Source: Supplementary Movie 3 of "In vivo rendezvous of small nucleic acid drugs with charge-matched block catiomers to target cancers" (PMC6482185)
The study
The authors mix small nucleic acids (siRNA or antisense oligonucleotide) with a Y-shaped polymer made of a positively charged poly(L-lysine) segment and two PEG arms, and test how these behave in the blood and tumours of living mice.

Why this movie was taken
It is the polymer-free condition of the blood circulation test. Naked siRNA (luciferase sequence) carrying the dye Alexa Fluor 647 was injected intravenously at 24 µg per mouse into a BALB/c mouse under isoflurane. The ear-lobe dermis, with its blood vessels, was filmed by intravital confocal microscopy (20x objective, 640 nm excitation, 10 µm optical slice). Single panel; red is taken to be the Alexa 647 signal, with no other marker described. The methods give video-rate recording for 3 min, then one snapshot per minute, so frames are probably not evenly spaced in time; use the printed clock, 0 to 90 min. Scale bar 100 µm.

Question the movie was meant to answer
Where is the labelled siRNA signal in the ear dermis after injection, and how, if at all, does its intensity change over time?

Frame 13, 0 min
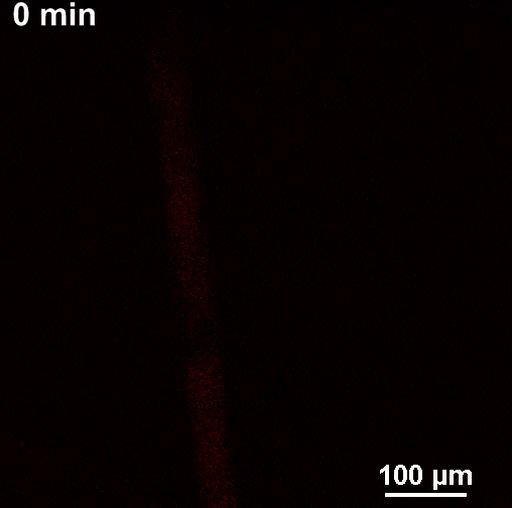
The mouse's beating heart is delivering newly injected siRNA to the ear dermis, where Alexa 647 signal appears faintly inside one straight vessel roughly 40 to 45 µm wide. That calibre suggests a small artery or vein rather than a capillary. Filling before its neighbours would favour an arterial supply vessel, but that is a guess, as no vessel marker or flow direction is available.

In this tissue, endothelium lines the vessels, plasma carries solutes past it, and capillaries exchange small molecules with the collagen-rich interstitium. Naked siRNA is a duplex of about 13 kDa, a few nanometres across. From other work, such molecules are filtered rapidly by the kidney, cut by serum nucleases and able to leak into tissue. Without the polymer, this mouse tests how long plasma holds the label unaided. The signal reports the dye, so it cannot by itself separate intact siRNA from labelled fragments.

For roughly the first 17 s of recording no label had arrived and the ear was evenly dark, with neither vessels nor tissue structure visible. Autofluorescence therefore adds little here, and those seconds give a baseline for judging leakage. For now the label is confined to the lumen. The lumen is unevenly lit, with an abrupt step partway along, probably where overlying tissue shades the vessel or it dips from the thin optical slice.

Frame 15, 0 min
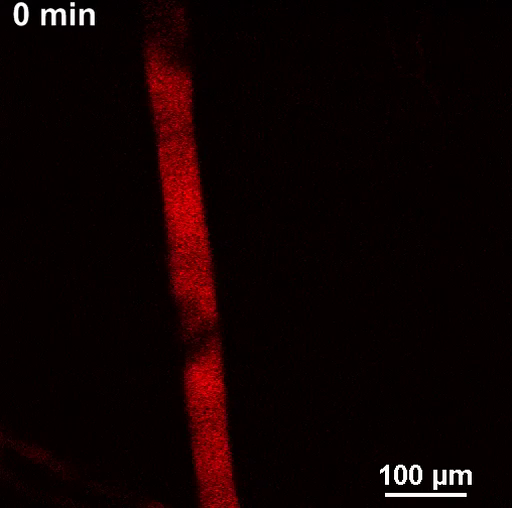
The circulation is still loading the ear with siRNA faster than kidney, nucleases or leakage can remove it: Alexa 647 signal in the main vessel climbs steeply within the 0 min reading, through an intermediate level. This probably reflects the injected bolus arriving and mixing into plasma.

Other vessels now carry label too. Faint, roughly parallel channels light up near the main vessel, and a very faint, thin, branching trace, probably capillaries, appears on its other side. The main vessel leading the others still fits an arterial supply, but vessels lying partly outside the optical slice would also look dim and late.

The label stays inside sharp vessel edges and the interstitium remains as dark as before label arrived, so the endothelium shows no detectable leak yet.

The dark gap along the lumen stays in place as filling proceeds, which supports shading by overlying tissue or a dip out of the slice.

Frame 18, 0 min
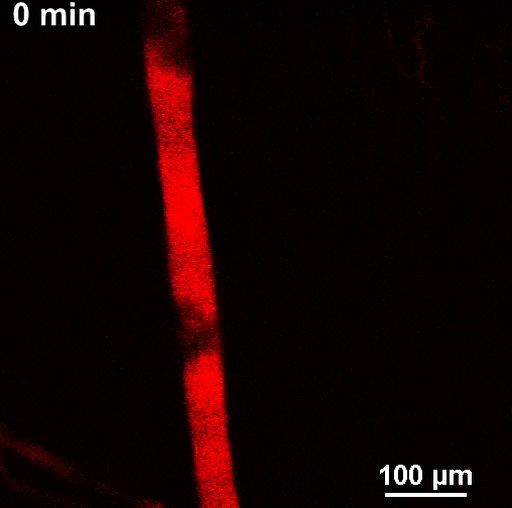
Plasma in the ear is still gaining labelled siRNA, because the heart delivers injected dose faster than kidney filtration, nuclease cutting or leakage can lower its concentration. Alexa 647 signal in the main vessel rises steadily through the interval, and its brightest stretch is now close to the detector ceiling, so further increases there could be under-reported.

Plasma flow is also carrying label into the microcirculation: the thin trace seen earlier now resolves into a branching, loop-like network, most likely dermal capillaries, whose signal roughly triples. Their faintness need not mean less siRNA in their plasma, since such narrow tubes fill little of the optical slice and red cells occupy part of each lumen. The paired side vessels stay much dimmer than the main vessel but rise by a larger fraction, as branches slightly later on the same incoming bolus would.

The interstitium stays dark, so leakage remains undetectable. Bright and dim stretches of the main vessel keep their places as all brighten, supporting a depth or overlying-tissue effect.

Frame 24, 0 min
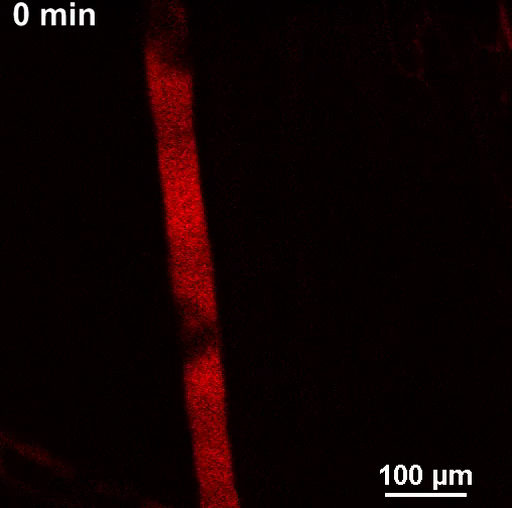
The main vessel's plasma has passed its peak and is now losing labelled siRNA: Alexa 647 signal stays high briefly, then drops steeply, by about a third, still within the 0 min reading. So fast a fall probably reflects the concentrated first-pass bolus moving on and mixing into the whole blood volume, with early kidney filtration and tissue uptake possibly contributing. Bleaching is an unlikely cause, since flow keeps replacing the dye. The near-saturated stretch may hide the true height of the peak, and so the size of the drop.

As the main vessel dims, another vessel at the field's edge, beyond the capillary loops, becomes visible and keeps brightening. The loops hold their position while they peak with the main vessel and fade, so a tissue shift does not explain it. Later filling suits a downstream or slower path and supports an arterial main vessel.

The paired side vessels fade with the main vessel, by about a third. The interstitium shows no convincing rise, so leakage near this vessel cannot account for the visible loss.

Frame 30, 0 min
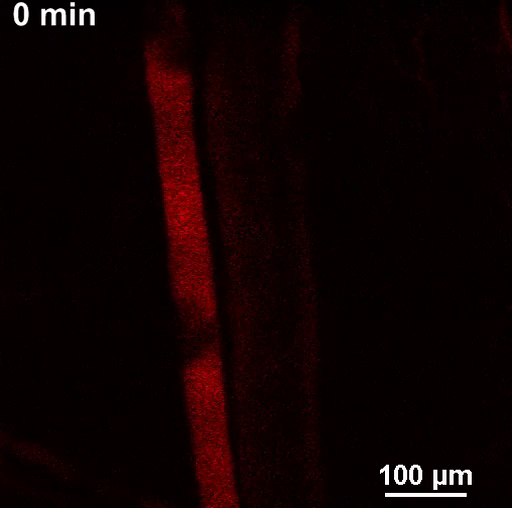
Labelled siRNA that has crossed the ear's microcirculation is probably now returning through a companion vein. A broad channel, roughly 105 to 110 µm across, fills faintly alongside the main vessel while that vessel dims further and then nearly levels off. This sequence strongly supports the main vessel being an artery, although flow direction is still not visible.

Alexa 647 signal appears along both margins of the vein at almost the same time, as a broad, stronger stream on the artery side and a thin one along the far wall, leaving the dimmest lane about two-thirds of the way across. Laminar flow would do this if labelled blood from tributaries keeps to the sides while less-labelled blood occupies the lane between. The vein's faintness probably reflects bolus dilution or a lumen partly below the slice.

Leakage is a poor explanation: a dark strip separates artery from vein, whereas escaping siRNA should be strongest beside the artery.

The capillary loops keep fading with the artery. The field-edge vessel holds its signal a few seconds longer before it too declines, which still fits a later position along the path.

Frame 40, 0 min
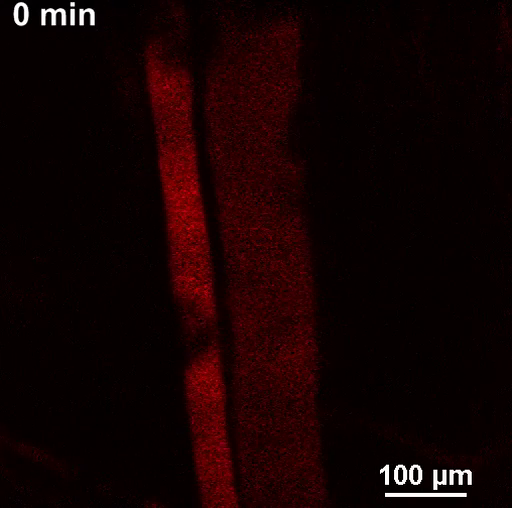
Venous return from the ear is catching up with arterial supply: labelled siRNA now spans the companion vein from wall to wall. Alexa 647 signal rises first as two marginal bands, then the dark core fills until the lumen is nearly uniform, while the artery dims only slightly. This change of pattern supports laminar streams with different transit times, probably early blood from nearby tributaries along the walls and later blood from longer paths in the centre. A curved side branch meeting the vein's far margin also lights up faintly, as a tributary would. A core lying outside the optical slice would not have filled in this way.

The artery's slower decline suggests that the bolus is mixing towards a common plasma level, perhaps helped by label returning on a second pass. The vein's lower signal need not mean that the ear tissue retained siRNA, since venous blood lags and depth affects brightness.

A notch in the vein's far margin stays dark, possibly unlabelled side inflow or overlying tissue. The strip between the vessels remains darker than either lumen. The interstitium rises by only a trace above its level before label arrived, so leakage may be starting but is barely detectable.

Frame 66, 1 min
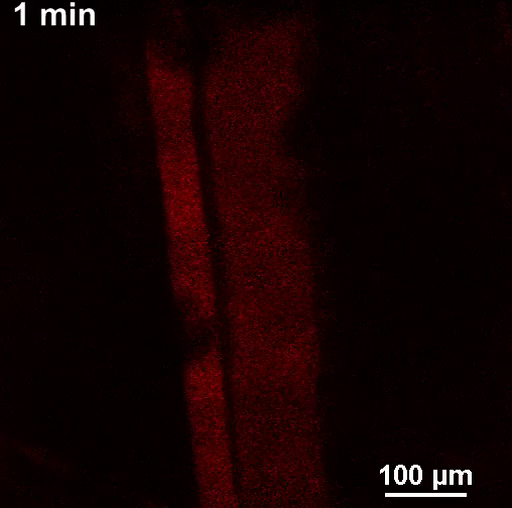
The mouse's blood reaches a common siRNA level during this interval, then begins to lose label as a whole. Alexa 647 signal in the artery falls by about a quarter, while the companion vein brightens for the first several seconds, peaks, and then dims by nearly a fifth. From the vein's peak onward both fall in proportion, the artery staying about 1.8 times brighter, as expected once returning blood resembles incoming blood and the remaining difference comes from depth or overlying tissue. A shared fall after mixing points to removal, most plausibly by kidney filtration plus escape and uptake across the body's tissues.

Some of that escape is probably visible here. The interstitium brightens slowly on both sides of the vessels while plasma dims, so vessel glare cannot explain it. It is still very faint, only one or two percent of the artery's peak signal, and probably comes from the many capillaries, as naked siRNA is small enough to cross their walls.

The capillary loops and field-edge vessel lose contrast as plasma dims and tissue brightens. The notch in the vein's margin remains dark although recirculating blood should all carry label by now, so unlabelled inflow looks unlikely; overlying tissue fits better.

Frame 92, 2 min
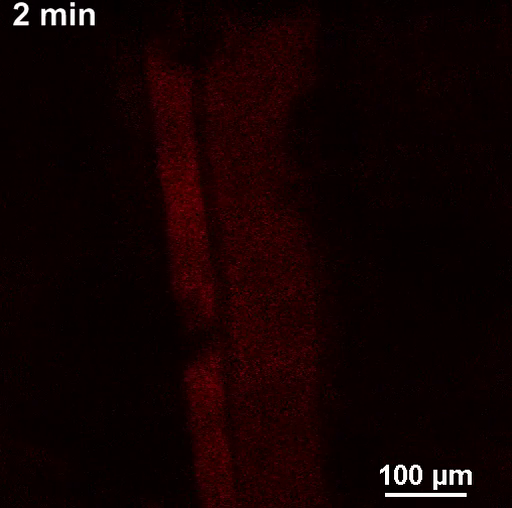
The mouse's body is now removing labelled siRNA from the whole circulation: Alexa 647 signal falls by about a quarter in both artery and companion vein between the 1 and 2 min readings, without another surge. Dimming of the two vessels in proportion is what systemic clearance predicts, whereas mixing alone would mainly bring them to a common level. The rate, roughly a third per minute, corresponds to a half-life near 1.5 min.

Kidney filtration is a plausible route but probably not the only one. Mice filter about 1 mL of plasma per minute per 100 g [PMC3747225], which is roughly a fifth of the plasma volume, so even a freely filtered solute would leave more slowly than this by filtration alone. Escape into tissues is the likely addition. Nucleases would not dim the dye directly, but shorter fragments should filter and leak faster.

That escape shows in the ear: the interstitium on both sides of the vessels roughly doubles its small gain over the level before label arrived, while rounded patches within it stay dark. The vein's outer edge also becomes more diffuse, as expected if label is crossing or gathering around its wall, though blur could contribute.

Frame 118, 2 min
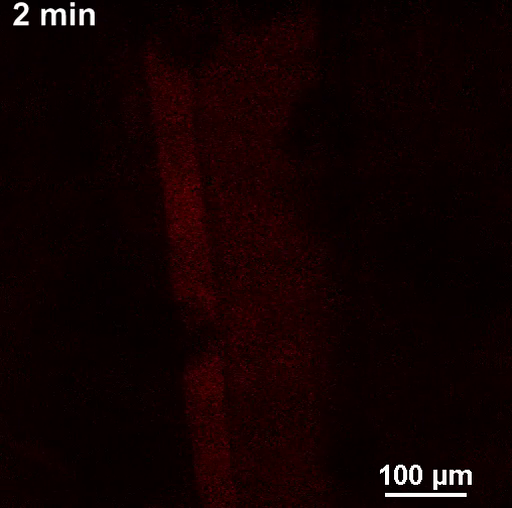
The mouse keeps clearing labelled siRNA from its blood during this part of the 2 min reading: Alexa 647 signal declines by a fifth to a quarter in artery and companion vein together, with no second surge. The artery keeps its outline as it dims, so focal drift is an unlikely cause, and the loss fits falling plasma concentration, led by some mixture of kidney filtration and escape into tissues.

The artery remains the brighter vessel, by a nearly constant ratio, throughout this shared decline. Since recirculating blood should by now carry similar siRNA levels in both, the remaining difference probably reflects depth or overlying tissue rather than siRNA being extracted by the ear.

The vessel walls gain no bright rim as the plasma empties, so there is no detectable build-up on the endothelium itself. The surrounding dermis, however, goes on brightening, by about half again of its earlier gain, and the rounded patches that exclude the signal become easier to see. The strip between the vessels holds its level while both lumens fall, which suggests that it too is gaining label. Leakage from the microcirculation is therefore continuing while the plasma supply declines.

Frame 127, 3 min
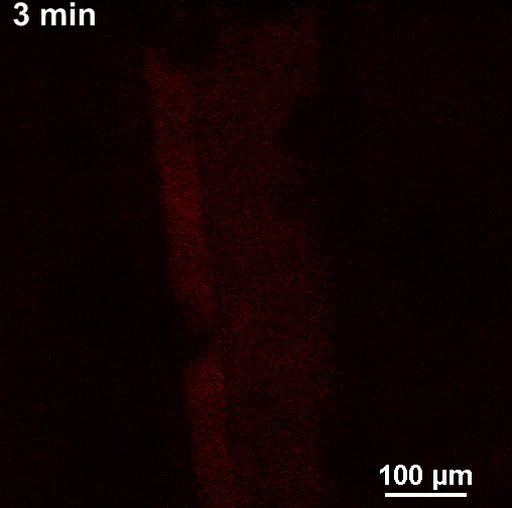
The mouse is still clearing labelled siRNA from its plasma, and the drop seen in the ear is small mainly because this interval is short, about 12 s at the pace of the fast recording although the clock turns from 2 to 3 min. Alexa 647 signal falls by about a tenth in the artery and slightly less in the companion vein, close to what the preceding rate of roughly a third per minute predicts. Clearance has therefore not visibly slowed, and there is no rebound.

The vein is not being spared. Its signal still stands well above the level before label arrived, and it follows the artery's decline.

The artery keeps its calibre, and the notch in the vein's margin stays dark. Label is meanwhile accumulating outside the lumens: the surrounding dermis brightens slightly again, to roughly an eighth of the artery's signal, and stands clearly above the rounded dark patches. The strip between the vessels is barely distinct, because the lumens are dimming while it holds its level. Continued leakage into the interstitium is the simplest explanation.

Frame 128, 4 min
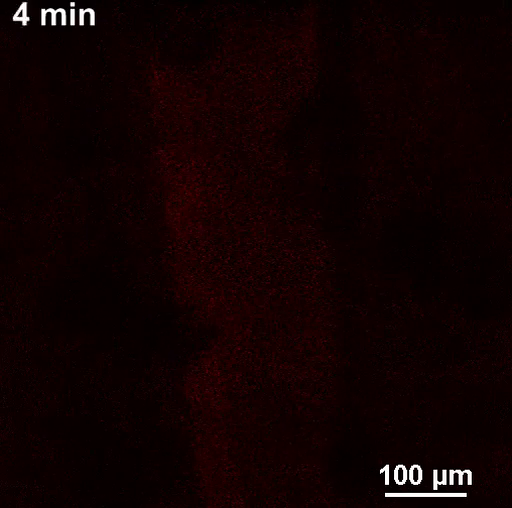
The mouse has now removed so much labelled siRNA from its plasma that the ear artery barely stands out: Alexa 647 signal falls by nearly a third in one minute in the artery, and by about a quarter in the companion vein. So similar a fractional loss fits continuing systemic clearance at about the rate seen before, through kidney filtration and escape into tissues.

The ear dermis moves the other way, gaining about a third over its previous excess above the level before label arrived. Opposite changes in plasma and interstitium within the same minute are what transfer across the capillary wall predicts; a general loss of focus or of illumination would not dim one and brighten the other in this pattern. The rounded patches in the dermis stay dark and are now plain, as regions that label does not enter or that block light would be.

The artery's vein-facing edge has blurred and the strip between the vessels has merged with them. The strip loses far less than either lumen, so much of its signal probably now comes from label outside the vessels, although a small focus shift could also soften that edge and exaggerate the artery's loss. The vein's outer edge has spread too, which fits label around its wall.

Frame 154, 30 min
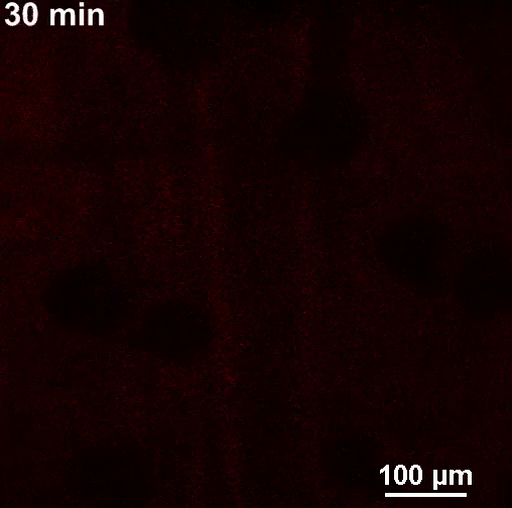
The mouse has emptied most of the detectable siRNA from its blood, while label has leaked into the ear's interstitium and become the brighter compartment. By 8 to 10 min the artery and vein no longer stand out by their Alexa 647 signal, and from about 10 to 13 min their lumens are darker than their margins. The dermis more than doubles its excess over the level before label arrived, rising fastest up to 10 min, peaking at about 18 to 22 min and just beginning to fall by 30 min. A gain change would not reverse the lumen-to-tissue contrast, and the dark patches hold their positions, so a large shift is unlikely.

A bright line runs between artery and vein and another borders the vein's far wall, probably label held in perivascular matrix or the outer wall. Escape of small siRNA or its fragments through capillaries, followed by slow return, would explain why tissue outlasts plasma, though the dye cannot show whether the siRNA is intact.

Rounded patches stay dark within the dermis, probably hair follicles with sebaceous glands that exclude label. One coincides with the vein's notch and another with the dark gap in the artery, so both were probably shadows of overlying follicles.

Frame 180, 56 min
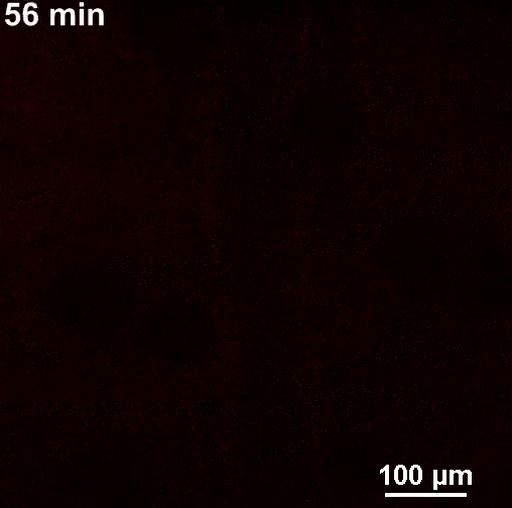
The ear dermis is now losing the little label that had probably leaked into it. Alexa 647 signal in the interstitium declines gradually between 30 and 56 min, approaching the darkness of the follicle-like patches, which keep their places but stand out less. With plasma already largely emptied, the gradient should favour return of siRNA or its fragments into capillaries, while initial lymphatics could drain more with tissue fluid; neither route is visible here.

This fall supports the idea that part of the tissue signal was mobile label, since stable autofluorescence would persist. Bleaching is harder to dismiss than it was in flowing blood, because interstitial dye is replaced slowly, and a slight focus drift could also contribute.

The lines along the vein fade too, so any label held in its wall or matrix was probably not durably retained. No vessel refills, and no bright cells emerge to suggest concentrated uptake.

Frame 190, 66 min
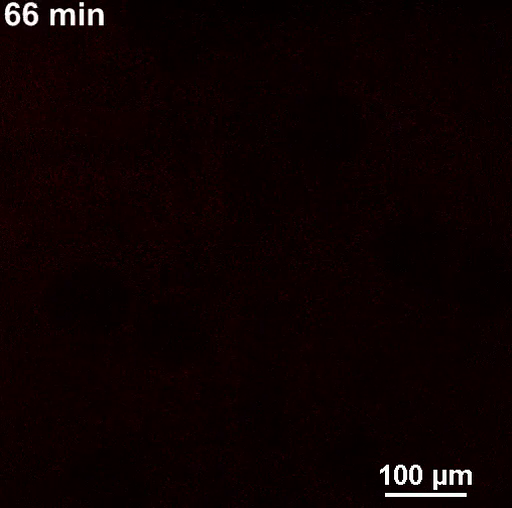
The ear dermis is still losing label at about the same pace as before. Between 56 and 66 min, the interstitial Alexa 647 signal falls by nearly a quarter of its excess over the level seen before siRNA arrived, steadily across the ten readings. A constant fractional loss of 2 to 3 percent per minute, a half-life of roughly 25 to 28 min, fits a single pool draining slowly from matrix into plasma and lymph, though slow bleaching could contribute.

The interstitium remains clearly above the follicle-like patches, which stay in place. Before label arrived, dermis and patches were equally dark, so this remaining contrast is mostly labelled siRNA, fragments or free dye rather than autofluorescence.

Neither artery nor vein refills, and the vein's lumen is still slightly darker than its borders, so any label returning from tissues elsewhere is too dilute to detect in this plasma. No bright cells or growing wall deposits appear, which gives no support for concentrated local uptake.

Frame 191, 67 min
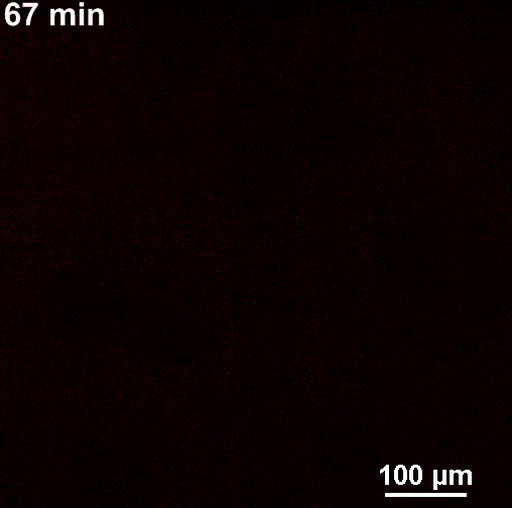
The ear dermis looks dimmer between 66 and 67 min, but too abruptly for the slow exchange between interstitium and plasma to explain. The interstitial Alexa 647 signal drops by nearly a fifth of its excess over the level before label arrived, on both sides of the vessels, against the 2 to 3 percent expected in a minute from the preceding washout. A fall this uniform and sudden is more likely a small focus or illumination change than a burst of drainage, so it should not be added to the tissue's losses.

The follicle-like patches remain the darkest areas and keep their places, so a large tissue shift is not the cause. Neither artery nor vein stands out as a filled lumen, which means plasma label has no detectable excess over the tissue background, though not that it is zero. The faint signal between the patches is still well above its level before siRNA arrived, so it is mainly residual siRNA, fragments or dye.

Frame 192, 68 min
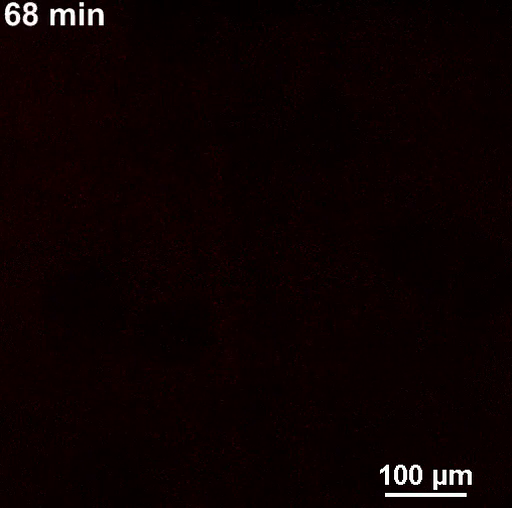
The ear dermis regains a little signal between 67 and 68 min, which reads as part of the preceding minute's abrupt dip undoing itself rather than as label returning to the tissue. The rise in interstitial Alexa 647 signal, about 5 percent of its excess over the level before siRNA arrived, is within the flicker between readings, and nothing in the vessels could supply it.

Two neighbouring follicle-like patches look somewhat sharper. They have probably not excluded or lost label within a minute; a slight focus change, or noise, is likelier.

Neither the artery nor the vein emerges as a filled lumen, so there is no sign of label returning to the blood at a detectable level. A faint, short streak lies beside the patches, on the former line between artery and vein where label lingered earlier. It may be the last of that perivascular residue, briefly exaggerated by noise. The remaining dermal signal is still about twice its level before label arrived, too high to be autofluorescence alone.

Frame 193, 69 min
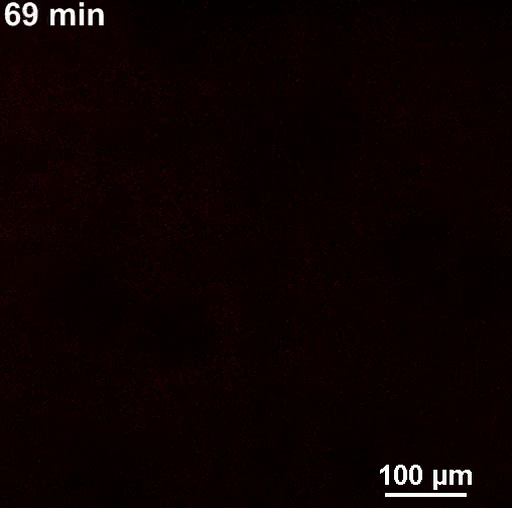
The ear dermis shows no clear gain or loss of label between 68 and 69 min. The interstitial Alexa 647 signal is a few percent higher, within the flicker between readings, and a minute of the slow washout seen earlier would remove only 2 to 3 percent, too little to detect here. One level reading therefore does not mean that exchange of siRNA, fragments or dye between tissue and plasma has stopped.

The two neighbouring follicle-like patches keep their places but look softer-edged again, which supports reading their sharper look at 68 min as noise or a slight focus change rather than label moving. The short streak beside them drops back towards its level in earlier minutes, so its brief prominence was probably noise on a weak perivascular residue.

Neither artery nor vein refills. The dermis remains well above its level before siRNA arrived, so the faint remainder is mainly residual label.

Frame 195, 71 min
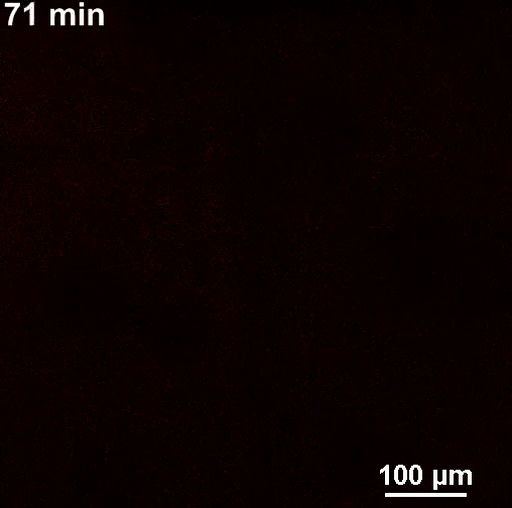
The ear dermis shows no loss that can be separated from noise between 69 and 71 min, but its slight fall is what slow washout would give. The interstitial Alexa 647 signal ends about 4 percent lower, against the roughly 5 percent that two minutes of the earlier rate would remove, so siRNA, fragments or dye may still be leaving the interstitium at an unchanged pace.

The follicle-like patches keep their places and stay darker than the dermis around them, while artery and vein do not reappear as filled lumens. The signal has looked roughly level since 67 min, yet that run starts from an abruptly low reading, so it is poor evidence for a true plateau. Stable autofluorescence does not account for it either, because the dermis was much darker and showed no contrast with the patches before label arrived.

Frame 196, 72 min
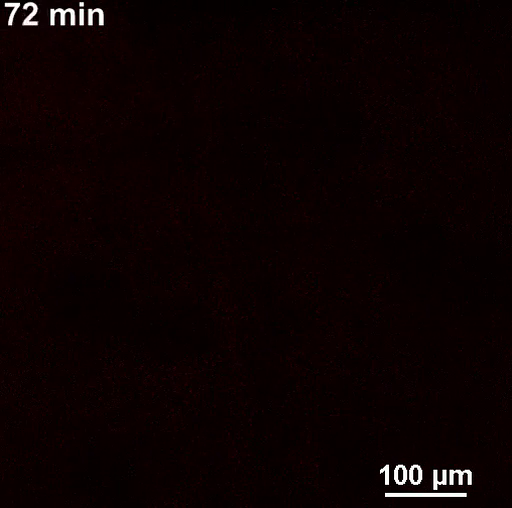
The ear dermis is probably still losing label slowly between 71 and 72 min, although one minute is too short to show it. The interstitial Alexa 647 signal is about 5 percent weaker, within the flicker between readings, and it now lies close to where the fractional decline seen from 30 to 66 min would have brought it. The apparent levelling since 67 min is therefore better read as one low reading followed by noise than as an end to the return of siRNA, fragments or dye from interstitium to plasma and lymph.

The follicle-like patches keep their places and remain the darkest tissue, so the dermis around them still holds signal, mainly residual label since it stands well above its level before siRNA arrived. Neither artery nor vein stands out as a filled lumen, and no bright cells or wall deposits appear.

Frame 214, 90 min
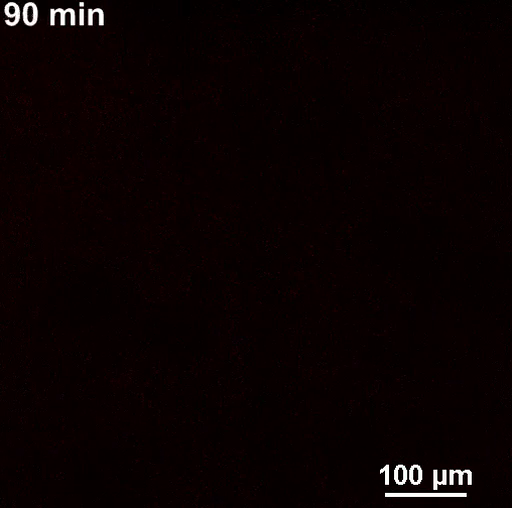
The ear dermis is still slowly losing label, probably because siRNA fragments or dye keep passing from the interstitium into plasma or lymph. The interstitial Alexa 647 signal loses a little over 40 percent of its remaining excess between 72 and 90 min, in all parts of the dermis, at about the same 2 to 3 percent per minute as before. A steady half-life of roughly 25 min since 30 min suggests one mobile pool draining without a firmly held remainder so far.

Washout is not proven, since bleaching of poorly replaced dye could also give a steady fractional loss. The follicle-like patches keep their places but contrast less with the dermis, so a large tissue shift is unlikely. The dermis still stands above its level before siRNA arrived, by nearly a fifth of its highest excess, so some label remains.

Neither artery nor vein refills, and no bright cells or wall deposits appear. Over the movie, naked siRNA label was mostly in vessels at first, left plasma within minutes while part of it leaked into the dermis, and then drained slowly from that tissue; the dye cannot show whether any siRNA stayed intact.

